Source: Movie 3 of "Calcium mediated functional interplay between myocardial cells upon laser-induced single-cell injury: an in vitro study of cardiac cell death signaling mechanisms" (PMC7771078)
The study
The authors culture primary heart cells from embryonic rats (18-19 days), kill one chosen cell with a pulsed 355 nm UV laser, and follow intracellular calcium in the cells around it. They compare mixed cultures with myocyte-enriched and myocyte-depleted ones.

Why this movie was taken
It shows a myocyte-depleted culture, in a cluster of predominantly non-myocytes (called fibroblasts in the paper); some myocytes can remain in such cultures. One non-myocyte is ablated; a red circle marks it. Cells are loaded with the calcium indicator Fluo-4AM (green, brighter when calcium rises). Single-panel confocal time series, 20x objective. The printed clock runs from -51.46 s to 44.64 s, with ablation at 0 s; about 0.3 s between movie frames. Scale bar 50 µm.

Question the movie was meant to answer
Does the calcium signal in the surrounding non-myocytes change after one cell is ablated, and if so where, when and for how long?

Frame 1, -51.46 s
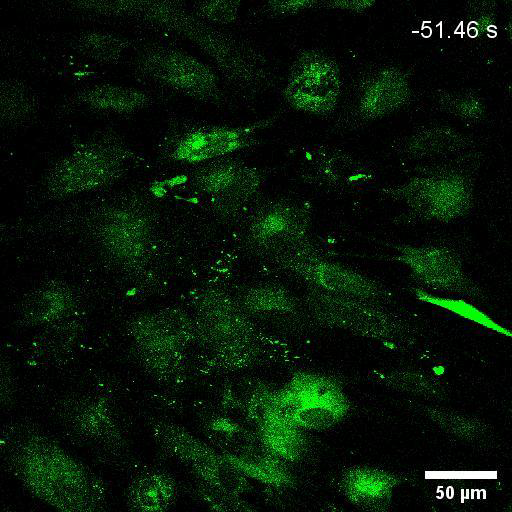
These spread cardiac non-myocytes, mostly fibroblasts in the paper's terms, appear to be at rest, holding cytosolic calcium low about 51 s before the injury. Resting cells generally do this by pumping calcium out across the plasma membrane and into the endoplasmic reticulum. Fluo-4 is accordingly faint in most of the broad, flattened cells, though a single frame cannot show whether any of them is firing spontaneously.

A few cells stand out. One large cell is bright around a darker oval nucleus, and a thin, spindle-shaped cell is intensely bright along its visible length. Either could hold more calcium, but Fluo-4 is not ratiometric, so greater thickness or dye loading would look the same; the spindle cell could also be stressed or a remaining myocyte. The small bright specks are probably dye trapped in organelles or debris.

Killing one cell will test how its neighbours sense damage. In other cell types, a ruptured cell spills ATP, which acts through P2Y receptors and IP3 to release stored calcium, while IP3 or calcium can also pass through gap junctions. Calcium could also enter through damaged membrane. The timing and reach of any neighbour response will help weigh these routes, but this uninjured baseline cannot yet distinguish them.

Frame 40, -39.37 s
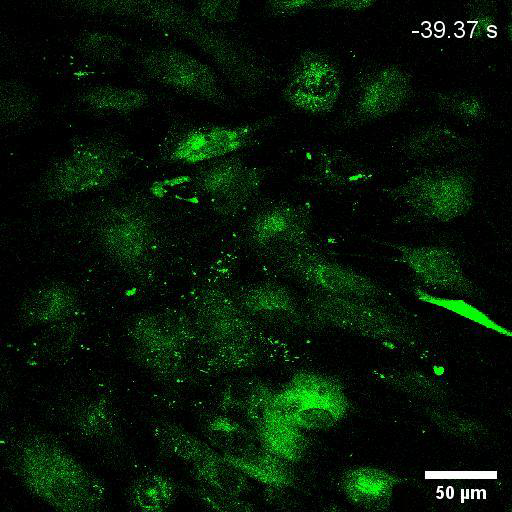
The non-myocytes stay close to rest for these 12 s. Fluo-4 drifts slowly by up to about a fifth in some cells, but none flashes and no wave passes between neighbours, so calcium leak and removal are close to balanced. IP3-driven transients in fibroblasts usually last several seconds or more and should have shown up, but a brief, myocyte-like spike of under a second could have been missed, and a slow oscillation need not complete a cycle in this time.

The large cell with the dark nucleus also keeps its brightness. That argues against a short transient, and favours heavier dye loading, greater thickness or calcium raised for longer than this stretch. The spindle-shaped cell looks just as steady, but much of it is saturated, so it could not report a further rise; it shows no visible beat or shortening, and nothing here marks it as an active myocyte. A bright, granular cell in the upper part of the cluster creeps up by less than a tenth, too little to interpret yet.

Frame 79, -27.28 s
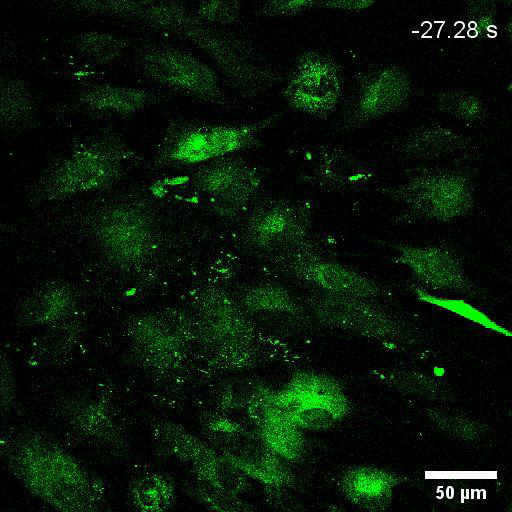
One non-myocyte near the left edge of the field has fired on its own, well before any injury. Its Fluo-4 signal climbs by roughly a quarter to a peak at about -35 s and falls back over the next several seconds, while the cells around it hold their level. A rise and recovery confined to one cell is unlikely to be a focal shift, and fits a spontaneous release of stored calcium that its pumps then clear. Cultured myofibroblasts from bladder also show spontaneous calcium transients, which very low ATP can enhance (PMC3187810), so some of these heart cells may be doing the same.

The bright, granular cell in the upper part of the cluster keeps brightening, now about a quarter above its start, with its nucleus filling too. A slow calcium rise is therefore likely there. Most other cells stay quiet and no wave crosses between cells. The culture is therefore largely at rest but not silent, and later single-cell events will have to be judged against this background.

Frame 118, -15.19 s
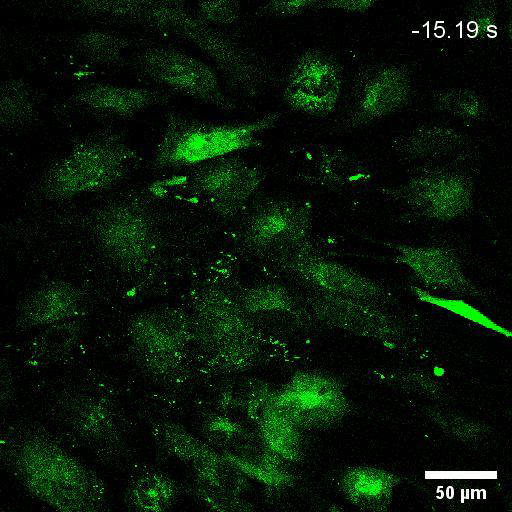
A slow, spontaneous calcium rise is reaching its height in the bright, granular cell in the upper part of the cluster. Its Fluo-4 signal is now about 60% above its starting level, its nucleus has roughly doubled and fills in, and its thin processes brighten with the body, as expected when calcium rises throughout one cell. The flat cells beside it hold level, so a focal shift across the field is a poor explanation. No wave leaves this cell, which suggests weak coupling to its neighbours or too little messenger to recruit them. The left-edge cell is also starting to brighten again.

The large curved cell does the reverse. From about -18 s its body dims and its sharp nuclear outline disappears within a few seconds. Calcium falling from an already raised level could produce this, as could a local change in cell height; the steady isolated cell below it argues against the whole field losing focus. About 15 s before ablation, the baseline thus contains slow single-cell changes but no spread between cells.

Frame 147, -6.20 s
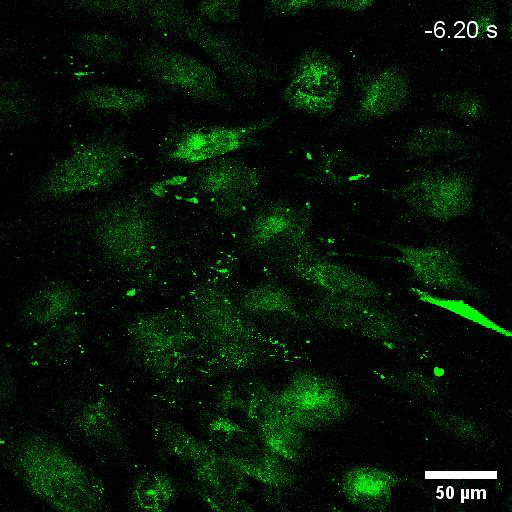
The granular cell now clears its spontaneous calcium rise. Its Fluo-4 signal falls from about 60% above its starting level to near 15% above it over these 9 s, faster than it rose, and its nucleus and thin processes fade together. Waning release with steady pumping would give this whole-cell decline. The left-edge cell fires a second time, peaking at about -13 s, roughly 22 s after its first pulse, so it looks like a slow spontaneous oscillator.

The large curved cell keeps dimming and its lower arm loses definition; falling calcium and a local change in height both remain possible. Thin processes of the cell beside the spindle cell become slightly clearer, so a small focal change contributes in places.

No wave crosses the cluster, and most cells are steady. The spindle cell still shows no contraction, and its saturated signal cannot report calcium. An injury response should therefore be recognisable by several neighbours rising together just after ablation, since single cells can fire without it.

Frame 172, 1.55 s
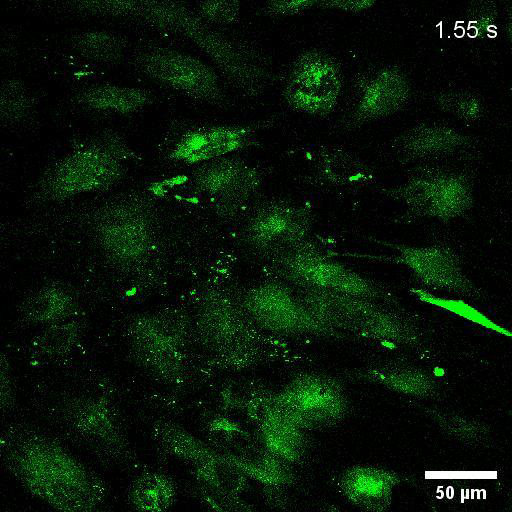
The injury response has begun. A circle flashes at -0.31 s over one elongated, faint cell left of the spindle cell, marking it as the target, and at 0.00 s that cell brightens at the marked spot. Calcium reaches its far end, about 33 µm away, within roughly a second. By 1.55 s the struck part is dimming again while the far end is still high. Calcium probably floods through the torn membrane, and Fluo-4 then leaks out.

Between about 0.9 and 1.3 s the neighbours join: the flat cell to its left, the elongated cell just above it, and a previously almost invisible cell below, all within about 50-70 µm. Their rise fits release from the endoplasmic reticulum, perhaps triggered by ATP or by messengers crossing gap junctions. The cell below responds across a dark gap, which hints at an extracellular signal, but thin unseen contacts could bridge it.

Some change is not caused by the injury: a faint cell on the far right began brightening about 6 s earlier, and the speckled cell beyond the flat one dimmed before the shot. The joint timing of the neighbours sets them apart. More distant cells show no clear rise yet.

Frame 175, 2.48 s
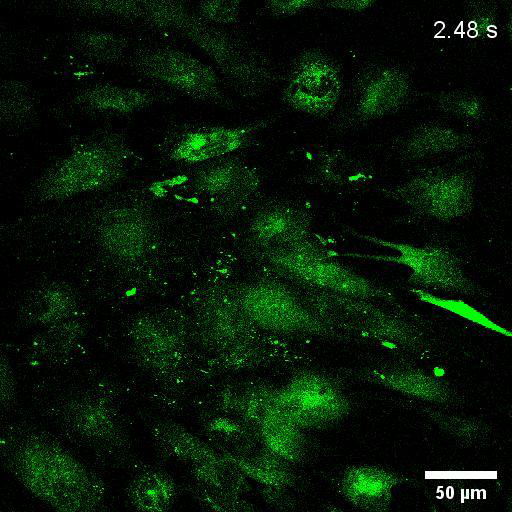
The calcium response is spreading to another ring of neighbours. The cell with two thin processes, just above the tip of the spindle cell, keeps its level until about 1.9 s, then Fluo-4 rises from 2.17 s and has doubled at the base of the processes by 2.48 s while the far side lags. That suggests release starting at one edge and probably spreading by IP3-receptor release from the endoplasmic reticulum. The large curved cell below the target also turns upward at about 2.2 s. It can still release calcium, so its earlier dimming had not left it unable to respond.

The first neighbours, the flat cell, the elongated cell and the cell below, are still climbing, so release outpaces their pumps. The ablated cell fades further where it was struck, to below its resting level, consistent with dye leaking out.

The bases of the processes lie about 60 µm from the marked spot, giving just under 30 µm/s, somewhat slower than the first neighbours' roughly 40 µm/s or more. Diffusing ATP or gap-junction relay could each manage that. Distant cells still show no clear rise.

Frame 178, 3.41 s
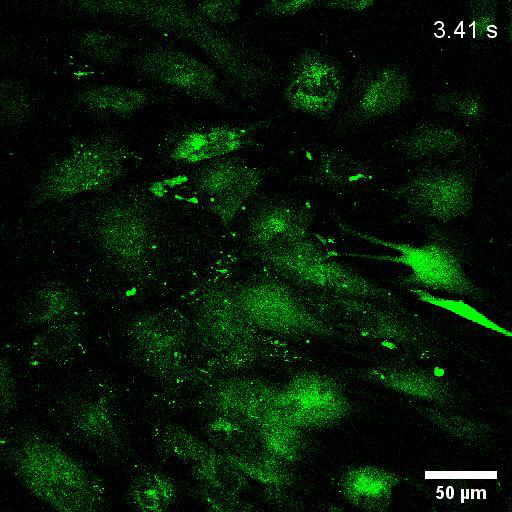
The calcium rise in the two-process cell now fills its body. Between 2.48 and 3.41 s, Fluo-4 brightens from the base of the processes toward the far side, crossing about 40 µm in roughly a second. That speed of 30-40 µm/s fits a regenerative wave, in which IP3 receptors, sensitised by IP3, respond to calcium from neighbouring release sites. Such a large, directional rise cannot be focal drift.

The wave starts on the side whose processes reach toward the elongated responder, so a gap-junction signal could have entered there. But that side also roughly faces the injury, so ATP would arrive there first too.

The large curved cell and the fainter cytoplasm beside it are now clearly raised as well, so the response is spreading below the target and not only along the processes. The elongated cell is already dimming slightly, probably as pumps return calcium to the endoplasmic reticulum and out of the cell, while the flat cell holds its peak. Farther out, a triangular cell on the far side of the cluster and a small cell in the lower group are only starting to lift.

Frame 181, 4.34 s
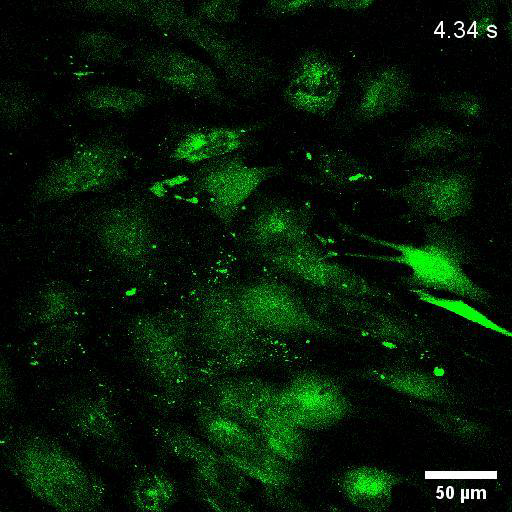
The calcium response now reaches cells more than 100 µm from the ablated cell. A triangular cell on the far side of the cluster climbs steadily from about 3.4 s, and by 4.34 s Fluo-4 has doubled across its body and into a thin process. A small cell in the lower group rises by more than half. They lie about 120 and 110 µm from the injury in different directions, so their similar timing suggests a signal spreading outward on several sides.

The cell between the elongated responder and the triangular cell barely changes. That mildly favours extracellular ATP over simple cell-to-cell passage, although a coupled cell can relay IP3 without itself releasing much calcium.

These arrivals average about 30 µm/s, against roughly 40 µm/s for the nearest neighbours, so the front is probably slowing. That is what a diffusing signal does, but relay by responding cells is not excluded, and differing receptor sensitivity blurs the comparison.

The two-process cell brightens further toward its far tip, while the elongated neighbour dims as calcium is probably cleared and the flat one holds close to its peak.

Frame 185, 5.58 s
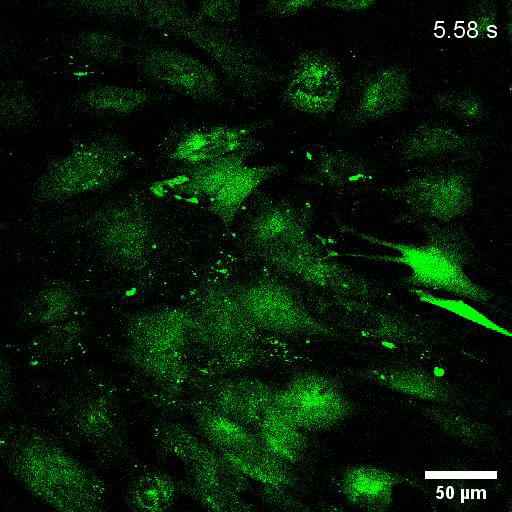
The calcium response keeps moving outward and recruits a broad, flat cell on the far side of the flat responder, roughly 120 µm from the ablated cell. It changes little until about 4.65 s. Fluo-4 then rises through its body and fills toward its upper margin by 5.58 s, consistent with store release spreading through the cell. The faint, speckled cell lying between it and the flat responder is also raised by about half, so this side offers a continuous chain of responding cells. Passage from cell to cell is therefore possible here, as is ATP. The triangular cell brightens further and the small lower cell nears a peak.

The new arrival averages about 23 µm/s, slower than the first neighbours. Slowing with distance is what diffusion predicts. Typical ATP diffusion over 5 s would be near 80 µm, but cytosol holds millimolar ATP and receptors answer to far less, so the leading edge of one burst could arrive earlier than that figure suggests.

The elongated responder dims further, and its half facing the injury falls below its resting level, perhaps because dye or calcium escapes through contacts with the wounded cell.

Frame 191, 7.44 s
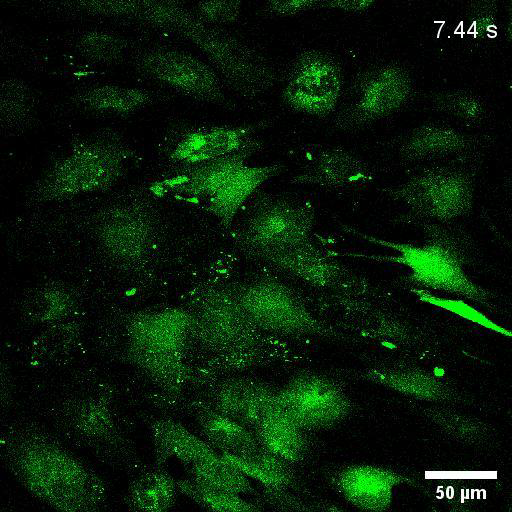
The calcium response is recruiting more cells, no longer in simple order of distance. In the lower group, adjoining elongated cells roughly 140 µm from the ablated cell brighten across their bodies from about 5.6 s. The isolated cell beyond them, only about 120 µm away, becomes clearly brighter and fuller by 7.44 s. It lies across a dark gap, which leans toward an extracellular signal such as ATP, though thin unseen contacts remain possible.

The cell between the elongated responder and the triangular cell now brightens modestly around its body, although it is only about 80 µm from the injury. Differences in receptor number, IP3 production or store filling could set each cell's delay. On the upper side of the cluster, a mottled, rounded cell about 160 µm away begins to lift.

The broad flat cell reaches its peak, while the small lower cell has already dipped. The ablated cell and the facing half of the elongated responder are now well below rest, with dark nuclei, which suggests that dye has left the wounded cell and perhaps leaked from its neighbour through shared junctions.

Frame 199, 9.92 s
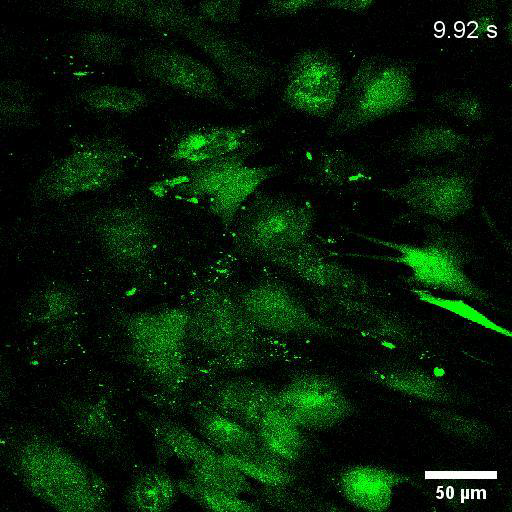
The calcium response recruits two adjacent cells on the upper side of the cluster, roughly 160 µm from the ablated cell. The mottled, rounded cell, which began lifting at about 7 s, peaks near 9.9 s at a third above rest. The oval cell beside it lifts slowly at first, climbs quickly from about 8.4 s and has doubled by 9.92 s, with a faint tail filling. Neighbours at the same distance thus start and climb on their own schedules. The arrivals average about 20 µm/s, continuing the slowing.

The granular cell next to the triangular cell does not respond, although it lies within reach. It had only just finished its own spontaneous transient, so its stores or IP3 receptors may still be recovering; weak receptor expression would also explain it.

In the lower group the small cell, after its first peak at about 5 s and a dip, is rising again. A second rise in one cell suggests oscillating IP3-driven release rather than a single emptying of its stores. The isolated lower cell has passed a peak at 8.4 s, and the flat responder near the injury is recovering.

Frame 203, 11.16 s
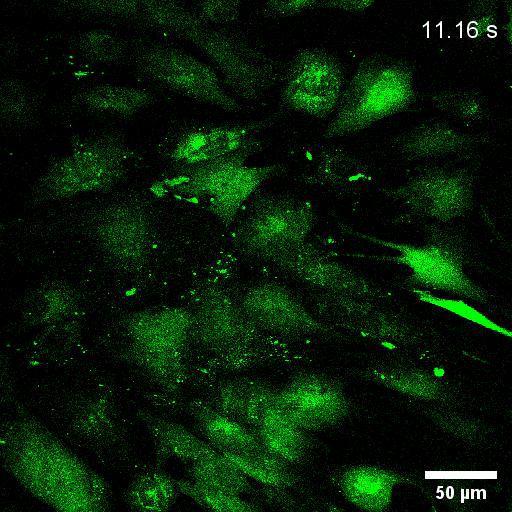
The calcium response has reached a large cell at the far lower-left edge of the culture, about 225 µm from the ablated cell. It lifts slightly from about 8 s, then rises steeply, and from about 10.2 s its previously faint outer end fills as well. Release therefore probably starts on the side nearer the injury and sweeps across the cell. The arrival averages about 22 µm/s, close to the cells at 120-160 µm but well below the first neighbours. A diffusing signal with some relay along the way would fit; this one arrival cannot separate them.

The oval cell on the upper side brightens further, and its tail, which extends partly toward the injury, fills after the body. Release therefore probably did not begin at the tail tip, although thin cytoplasm also yields less signal.

The small cell in the lower group reaches a second peak at about 10.8 s, as high as its first 5-6 s earlier, so this cell is oscillating. The triangular cell also turns upward again after a dip. The two-process cell and isolated lower cell decline slowly, consistent with calcium clearance.

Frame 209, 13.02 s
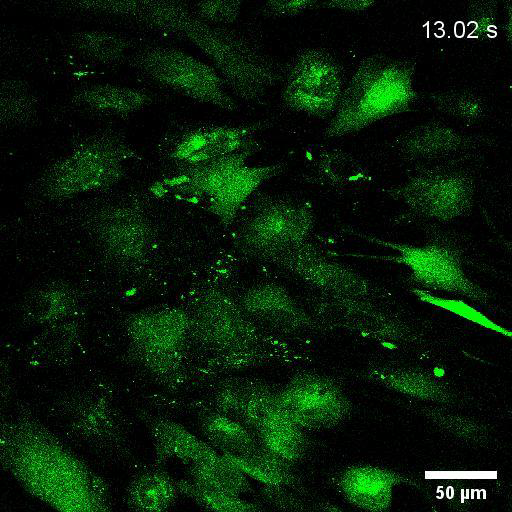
Several responding non-myocytes now oscillate instead of holding a plateau. The triangular cell peaks a second time at about 13 s, some 7 s after its first peak, and an elongated cell of the lower group does the same after 5-6 s. The small lower cell falls from its second peak, and the isolated lower cell is in a trough. Their calcium never returns fully to rest between peaks, and neighbours are out of step, so each cell probably runs its own cycle of IP3-driven release and refilling of the endoplasmic reticulum. A shared extracellular pulse would tend to synchronise them.

Near the injury, recovery is further along. The flat responder loses Fluo-4 signal smoothly and has now shed most of its rise, about 10 s after it began, as pumps outpace waning release.

Farther out, the oval cell and the large lower-left cell reach their highest levels. A tapered, elongated cell on the upper left, about 200 µm from the injury, starts to brighten, by roughly a sixth so far. It is small, but only this cell lifts so clearly in that group, which favours a late recruit over focus.

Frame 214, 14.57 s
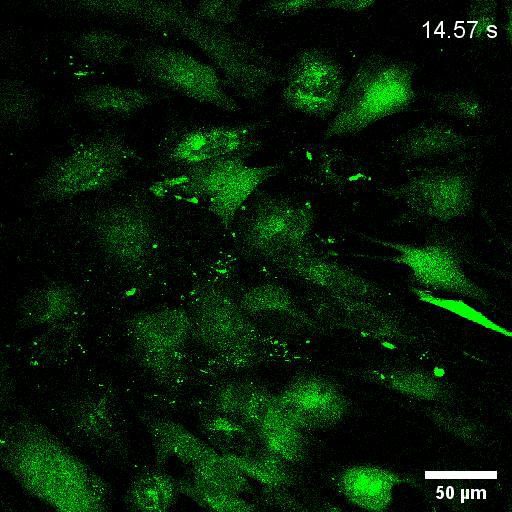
Calcium recovery is now reaching cells well away from the injury. The broad flat cell beyond the flat responder loses Fluo-4 signal quickly from about 12.5 s and is clearly dimmer across its body by 14.57 s. Its calcium stayed above half its peak for roughly 8 s, close to the 10 s seen beside the ablated cell. Similar durations with staggered onsets suggest that each cell's own release and pumping set the length of its response, rather than how long it is exposed to the injury signal.

Not every cell simply recovers. The isolated lower cell rises again from its trough toward a second peak, so it too oscillates, with a spacing near 7 s. The small cell in the lower group drops toward rest after its two peaks, leaving a bright crescent beside its nucleus, where cytoplasm is probably thicker or richer in loaded organelles.

Recruitment also continues. The tapered, elongated cell on the upper left is now 40% above rest and filling along its taper, about 200 µm from the injury and several seconds after the lower-left cell at a similar distance. The oval and lower-left cells stay raised, slightly below their peaks.

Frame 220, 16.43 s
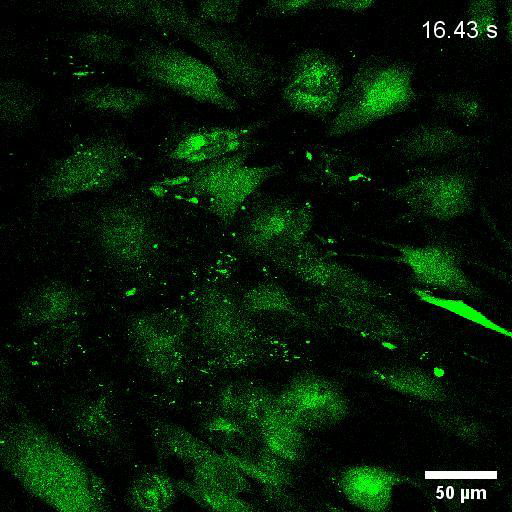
A late responder is now rising while earlier cells recover. The tapered, elongated cell on the upper left has climbed to about 80% above rest by 16.43 s, with its body and taper filling together, although it is about 200 µm from the injury and cells at that distance elsewhere responded 4-5 s sooner. Its neighbours keep their level, so this is a real calcium rise and not a focal change. A slow climb over several seconds suggests that the signal arrived weak: in bladder myofibroblasts the delay to the first calcium peak is longer at low ATP (PMC3187810).

The broad flat cell is back near its resting level. The two-process cell falls steadily and has lost about two-thirds of its rise, so pumps have been outpacing release there for some time. The oval cell has dropped by about a quarter of its rise, and the triangular cell is falling from its second peak. The isolated lower cell stays high around its second peak.

Recovery therefore does not follow order of onset; IP3 production, calcium entry and pump capacity probably differ between cells.

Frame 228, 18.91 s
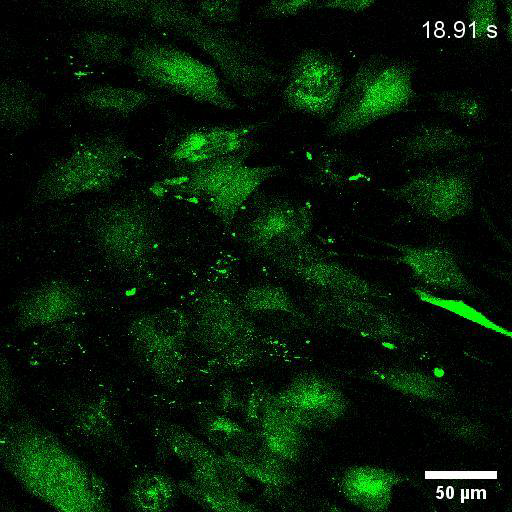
The late wave reaches its height on the upper left, while early responders finish. The tapered, elongated cell there peaks at 18.9 s, more than double its resting Fluo-4 level, about 19 s after the injury. The two-process cell, which has been dimming since about 5 s, is now almost back to rest; its calcium was above half its peak for about 12 s. Its fall has no front, as expected if pumps work throughout the cytoplasm while release wanes. The broad flat cell is back at rest with a dark nuclear outline.

The isolated lower cell now drops from its second peak, having lost more than half its rise. The triangular cell dips and then turns up weakly again, consistent with a damped oscillation.

A cell near the left edge, roughly 200 µm from the injury, also brightens from about 18 s. It fired twice before the ablation, about 22 s apart, so this pulse is probably another spontaneous one and not a late recruit, although it is stronger than the earlier two and the injury signal could have boosted it. The large lower-left cell stays raised.

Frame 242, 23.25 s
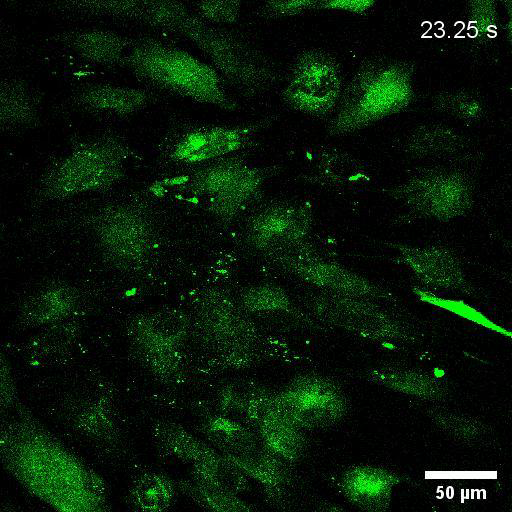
Calcium clearance now dominates, but recruitment continues at the margin. The isolated lower cell is back at its pre-injury level by 23.25 s; it still looks bright only because it was bright at rest. The triangular cell, after a third, weaker peak at about 20 s, loses Fluo-4 gradually and is past half recovery, having stayed above half its peak for nearly 18 s in all. Successively lower peaks suggest that IP3 is falling or its stores are refilling less each time.

The oval cell does not fall steadily: it rises to a second peak at about 21 s and then begins to decline, so it oscillates more slowly than the lower cells. The left-edge cell's pulse peaks at 20 s and is over within about 5 s, like its two pulses before the injury, which supports a spontaneous origin.

A cell cut off by the upper edge, about 215 µm from the injury, triples its Fluo-4 signal from about 20 s. Only a sliver is visible, but focus could not produce so large a change, so it is a genuine late transient. It could have received a slow, weakened signal or fired by itself.

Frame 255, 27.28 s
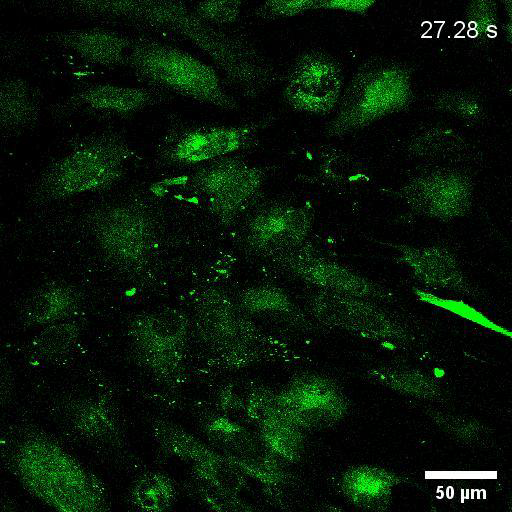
Calcium removal now overtakes release or entry in the distant responders. The large lower-left cell, which held a rippled plateau until about 24 s, loses Fluo-4 signal across its body, and the outer end that filled late is almost back to its resting darkness by 27.28 s. Its calcium stayed above half its peak for about 15 s. The oval cell on the upper side also enters its main recovery, falling steadily since about 22 s, and is now past halfway. The tapered upper-left cell declines from its peak as well. Distance therefore seems to set when a cell starts more than how long it responds. The declines have no clear front, as expected if pumps work throughout the cytoplasm.

The once almost invisible cell below the target, among the first to respond, is one of the last to recover: it fell below half its peak only at about 23 s. In other fibroblasts a plateau of raised calcium depends on entry from outside (PMC3848849), and that could sustain it here.

At the upper left, about 220-250 µm away, two faint flat cells are rising slowly. They may be very late recruits or spontaneously active.

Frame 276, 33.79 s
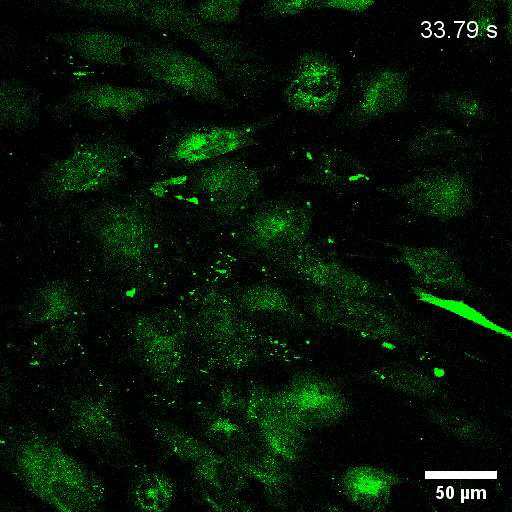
The oval cell on the upper side completes its calcium recovery. Its Fluo-4 signal falls steadily through this interval, the tail disappears, and by 33.79 s the body is back at its resting level, showing the streak it had before the injury. The adjacent mottled, rounded cell keeps its level, already back at rest since about 25 s, so a focal shift is unlikely. The oval cell rose for two peaks and stayed above half its maximum for about 16 s. The tapered upper-left cell and the large lower-left cell have also shed most of their rise.

At the same time a flat cell farther to the upper left slowly gains about 40% over its recent level, and another faint one nearby holds at about twice its resting signal. Both lie more than 200 µm from the injury and rise over many seconds, unlike the quick early responders. A weak, late signal could explain this, but this culture also fires spontaneously, so the link to the injury is uncertain. The cell at the upper edge is recovering from its late transient.

Clearance times thus differ widely, even between cells at similar distances from the injury.

